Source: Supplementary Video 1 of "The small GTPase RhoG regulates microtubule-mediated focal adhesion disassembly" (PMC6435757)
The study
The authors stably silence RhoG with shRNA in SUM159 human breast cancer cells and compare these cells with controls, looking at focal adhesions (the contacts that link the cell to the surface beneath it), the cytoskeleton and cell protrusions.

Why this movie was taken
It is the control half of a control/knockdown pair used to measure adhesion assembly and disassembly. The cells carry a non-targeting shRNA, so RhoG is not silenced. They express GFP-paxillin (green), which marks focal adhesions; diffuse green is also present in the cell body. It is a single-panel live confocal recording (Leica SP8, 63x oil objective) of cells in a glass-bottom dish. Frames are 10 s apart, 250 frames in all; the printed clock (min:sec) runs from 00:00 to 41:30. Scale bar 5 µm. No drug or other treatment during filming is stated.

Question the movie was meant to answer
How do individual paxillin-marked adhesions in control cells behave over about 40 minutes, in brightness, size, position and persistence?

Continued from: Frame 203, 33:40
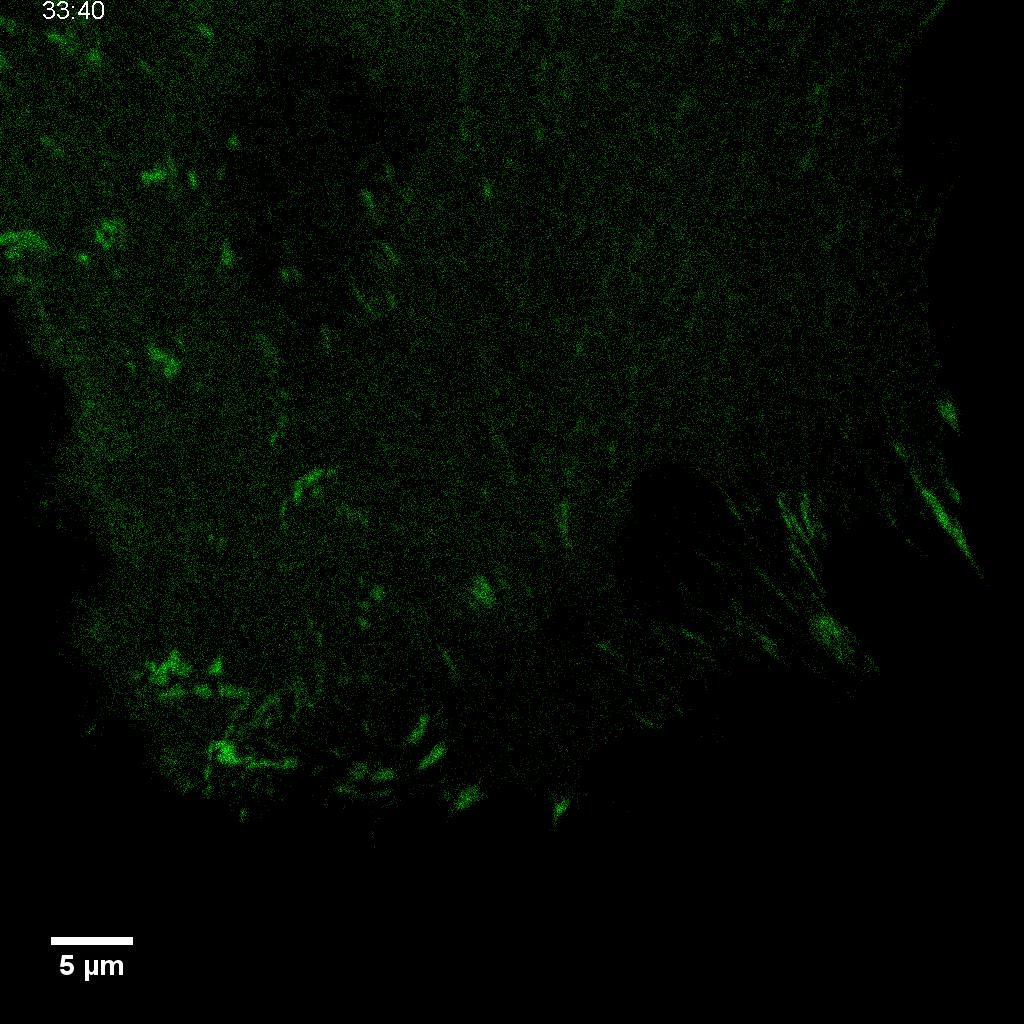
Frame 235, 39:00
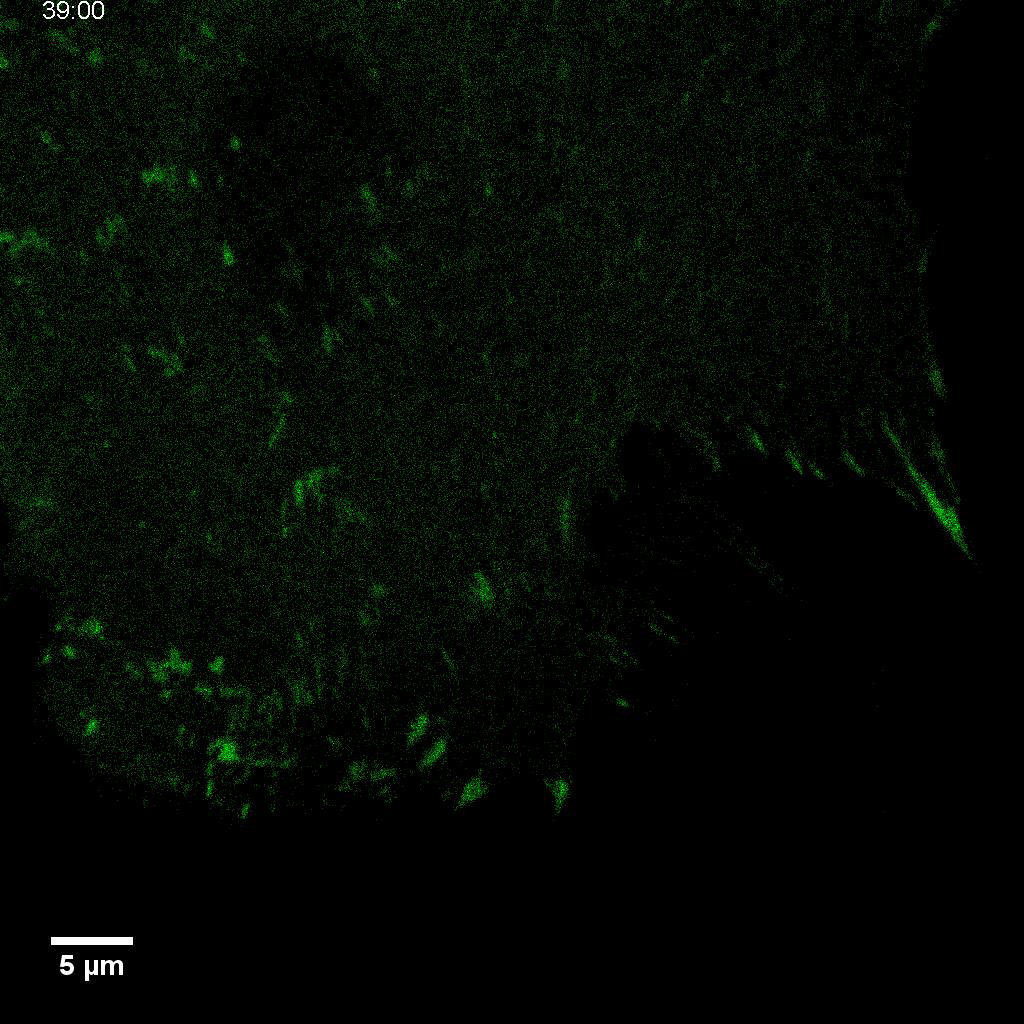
The cell lets go of the dense corner gradually. The remnant glides inward at roughly 1 µm per minute while its peak paxillin signal falls about tenfold between 36:10 and 39:00, and the bay beside it deepens as the thin sheet toward the isolated streak empties between about 35:30 and 37:40. From 38:30 only a faint, straight tail remains, and its tip still draws in, so it is probably a thin retracting process. Gliding with progressive scaffold loss fits actomyosin pulling on bonds that are lost faster than they are replaced; there is no sudden recoil that would point to rupture. The thin streaks inside that corner slide about 3 µm inward and shorten into small plaques along a new concave edge. The isolated streak thickens and brightens as its tip draws in by less than 1 µm, consistent with taking more load.

Meanwhile the opposite flank advances up to about 5 µm. A faint dot in its fringe brightens by 35:30, before cytoplasm fills in around it, and a diffuse patch nearby condenses into plaques by 37:10. Older plaques behind dim in place, while several near the anchoring corner persist. Front assembly and rear release thus coincide, as expected of migration toward this flank.

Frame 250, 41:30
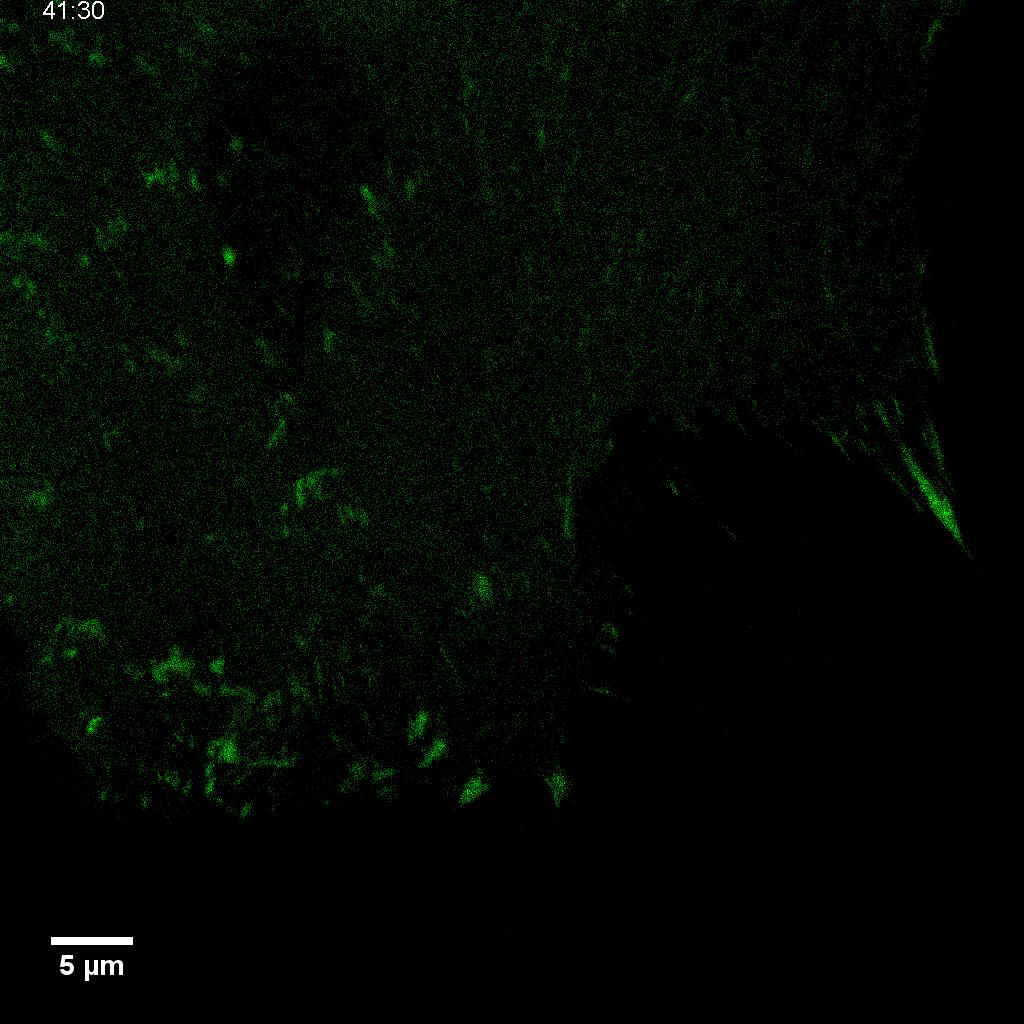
The cell keeps retracting its rear while the flank moves on. The faint tail of the lost corner draws in about 5 µm more, fastest just after 39:00. The small plaques along the new concave edge fade one after another, those nearest the lost corner first, as that margin draws in up to about 2 µm; by 41:30 only the one beside the isolated streak is still distinct. They were transient footholds. The isolated streak instead keeps its tip and splays into several thin strands at its inner end, and the plaque on the margin above it ends up about 2 µm inward. Contractile bundles probably now converge on this last strong rear anchor, though the load itself is not visible.

On the advancing flank, cytoplasm fills the small bay mainly between 39:20 and 40:20, moving the margin out 2–3 µm around adhesions that stay in place. Diffuse paxillin at the nearby edge resolves into separate dots, again suggesting condensation behind the front. The corner plaques barely move. In this control cell, then, adhesions lasting minutes coexist with anchors lasting tens of minutes, and their fate follows local edge behaviour more than age.

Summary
This SUM159 cell moves by building paxillin-rich adhesions behind an advancing flank and releasing them at a withdrawing rear. At 00:00 its fan was strongly anchored at both corners, beside a bare concave flank. By 09:00 the flank above the concavity had advanced, and diffuse paxillin behind its edge was resolving into discrete plaques; many dimmed as the edge moved on. From about 19:00 the concavity itself protruded, becoming a convex leading edge by 28:20. The nearby corner plaques stayed largely in place, dimmed until about 18:00, then brightened severalfold as the sheet overtook them. Meanwhile the fan's outer margin withdrew. The dense opposite corner held until about 24:00, weakened from about 25:00, shrank quickly from 30:10, and glided inward at about 1 µm per minute until only a faint retracting tail remained near 39:00. By 41:30 the isolated streak had thickened into the main rear anchor in view, the flank had advanced more than 20 µm in places, and the dim oval, probably the nucleus, had shifted about 4 µm toward it since 13:30. Rac-driven actin growth in front and myosin contraction behind probably power this, but neither was imaged.

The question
Control adhesions are heterogeneous. Many front plaques appear and brighten in place within a few minutes, then fade. Some corner plaques and the isolated streak last the whole movie, though they change shape. Most front plaques stay put, while withdrawing ones glide inward: the fan's outermost plaque travelled about 9 µm in 25 minutes as one compact spot, then nearly stopped, enlarged and lasted to the end. Persistence therefore does not require a fixed position. Sliding adhesions are also known from other migrating and stationary cells, and adhesions at protruding edges turn over faster than those at retracting ones (PMC6639384, PMC6686007). The isolated streak grew about 5 µm outward until 06:00, dimmed until about 18:10, then thickened. The dense corner persisted through 23:00, shrank by 33:40 and was gone by 41:30. The movie answers the question clearly for position and persistence, but only partly for brightness: the diffuse signal falls by more than half, so bleaching or defocus probably contributes, although the corner group (18:10–28:10) and the streak (28:20–41:20) brighten against that trend. One control cell cannot show RhoG's effect.

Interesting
First, diffuse paxillin patches repeatedly condensed into plaques behind the front (14:20–15:50, by 20:40, by 37:10). This could reflect integrin clustering or scaffold condensation; talin and vinculin phase-separate on membranes in vitro (PMC11166923). I am confident of the sequence, not the mechanism; a thick edge settling onto the glass could contribute. TIRF imaging with a volume marker and labelled integrin, plus FRAP, would test this.

Second, the dense corner was released by gliding and gradual paxillin loss over more than ten minutes, with no sudden recoil. This suggests bonds turning over under sustained pull until too few remain, not a single rupture. I am confident of the gradual timing, less of the explanation: treadmilling of scaffold would look like sliding. Photoactivated paxillin, traction force microscopy, and reducing myosin activity before release would separate these.

Third, curved or branching adhesions formed far behind the front, including a chain along the rim of the probable nucleus (09:00, 13:30, 33:40). They could be remodelled plaques under multidirectional tension, contacts left by ventral actin waves, which form integrin adhesions in other cells (PMC3206032), or podosome-like or clathrin-associated structures. Confidence is low; co-imaging actin, vinculin, clathrin and a nuclear marker would distinguish these.

